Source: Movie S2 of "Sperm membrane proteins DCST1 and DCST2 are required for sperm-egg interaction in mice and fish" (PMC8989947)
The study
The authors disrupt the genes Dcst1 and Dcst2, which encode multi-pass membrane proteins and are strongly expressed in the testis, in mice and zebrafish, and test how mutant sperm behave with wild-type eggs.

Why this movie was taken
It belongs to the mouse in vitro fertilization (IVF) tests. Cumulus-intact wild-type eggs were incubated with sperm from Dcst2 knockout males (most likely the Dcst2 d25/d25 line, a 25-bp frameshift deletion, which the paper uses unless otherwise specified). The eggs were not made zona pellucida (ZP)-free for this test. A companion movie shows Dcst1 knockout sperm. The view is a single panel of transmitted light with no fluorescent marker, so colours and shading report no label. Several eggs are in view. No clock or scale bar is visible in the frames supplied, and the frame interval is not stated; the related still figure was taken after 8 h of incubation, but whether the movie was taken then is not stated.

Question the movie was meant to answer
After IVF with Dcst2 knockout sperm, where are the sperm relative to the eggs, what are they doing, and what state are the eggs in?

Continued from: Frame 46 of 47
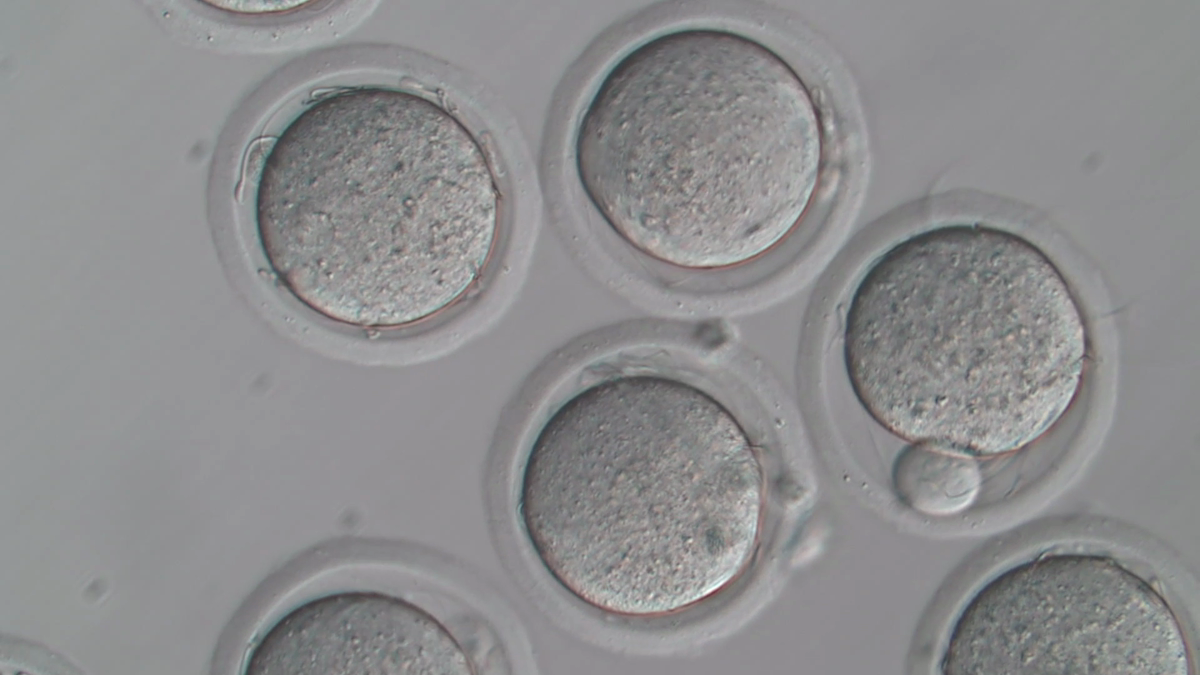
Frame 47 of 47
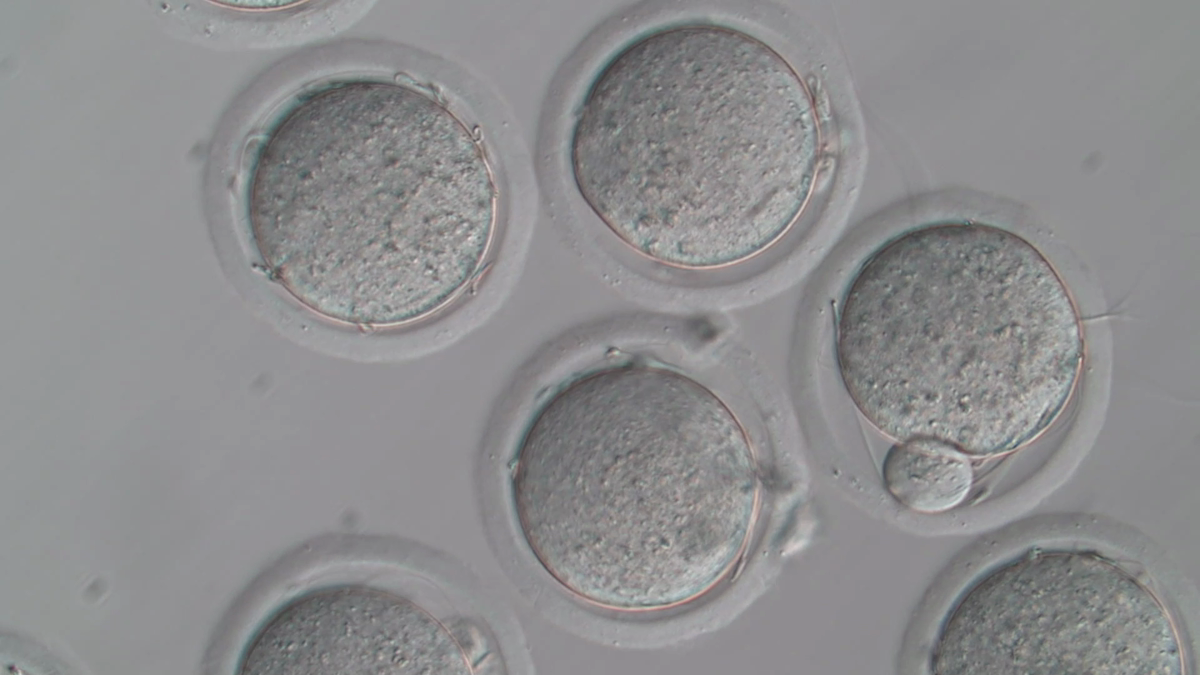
More sperm can be seen inside the zonae, but this last step mainly shows a different depth, because optical edges change in every egg at once; I would not read these changes as swimming or new arrivals. In the right-hand egg, a dark rod with a fine tail hugs the oocyte, and a thin line continues toward the polar body. One long flagellum is a good reading, although the oocyte margin still hides the join. On the other side of that egg, the flagellum through the zona can now be followed from the oocyte margin to the outside, so this sperm is still only partly through the coat. Above the central egg the tail fan blurs and a small bead, possibly a head or bent tail, sharpens near the zona; another slender profile lies along the opposite oocyte margin.

The upper middle oocyte's bulge looks shallower at this depth, as expected of a local dome cut at another level.

No egg shows a new polar body, clear pronuclei or cleavage. Dcst2-mutant sperm thus cross the zona and many stay motile, but accumulate at the egg. A membrane-level block is likely; in separate assays, mouse sperm lacking both DCST1 and DCST2 bound the oolemma but did not fuse (PMC8055269).

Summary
An ovulated mouse egg admits sperm in stages: penetration of the zona pellucida, binding to the oolemma, then fusion, which triggers activation and blocks to further sperm. In this movie, Dcst2-mutant sperm lie inside the zona of all four fully visible eggs from frame 1, and one flagellum stays threaded through the right-hand zona throughout without visibly advancing. From the first frames onward, flagella beat in all four eggs. The cluster above the central egg bends repeatedly but stays put. On the upper left egg most sperm are nearly still, but one beats its tail through frame 46 about an end fixed at the oocyte margin. In the upper middle egg a tail segment shifts along the perivitelline space by frame 26. The granule patterns of the central and upper middle oocytes change progressively, while those of the other two hold, so the first two probably turn slightly in their coats. A dusky patch in the central oocyte darkens around frames 36 to 40. Frame 47 is mainly a change of focal depth. The eggs remain uncleaved, with no new polar body or clear pronuclei. Real elapsed time is unknown.

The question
The movie answers partly. It clearly places Dcst2-mutant sperm in the perivitelline space, past the zona, in four eggs (frame 1, and frame 47 at another depth). At least one sperm in each egg is motile, whereas most upper left sperm are still. The eggs look intact and uncleaved, without clear pronuclei; one has a single polar body, probably the first. Accumulated motile sperm favour a block at the egg membrane. The anchored upper left sperm suggests adhesion without fusion, matching assays in which mouse sperm lacking DCST1 and DCST2 bound the oolemma but did not fuse (PMC8055269). The movie alone cannot prove adhesion, exclude fusion by the still sperm, or, without a time scale and a wild-type control, establish failed activation.

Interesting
The upper middle oocyte carries a lasting bulge over granule-poor cytoplasm, standing out about 4% of the oocyte's radius and unchanged from frames 1 to 46. It is probably the cortex over a metaphase II spindle, which would mean an unactivated egg; a fertilization cone is the alternative. My confidence is moderate. DNA and spindle staining would decide.

The central and upper middle oocytes lose their original granule pattern while the upper left and right-hand ones keep theirs. Beating sperm may be turning these oocytes; cytoplasmic streaming or a small vertical shift is also possible. The change is clear, its cause uncertain. Imaging through depth, with flagellar beating inhibited, would test it.

Sperm motility differs around the same upper left egg: one sperm beats while its neighbours are still. The still ones may have arrived earlier and become exhausted, or be held at the oolemma or zona. In wild-type IVF some non-fertilizing sperm also stop in the perivitelline space (PMC12894720). Viability dye, DNA-dye transfer for fusion and arrival-time tracking would separate these.

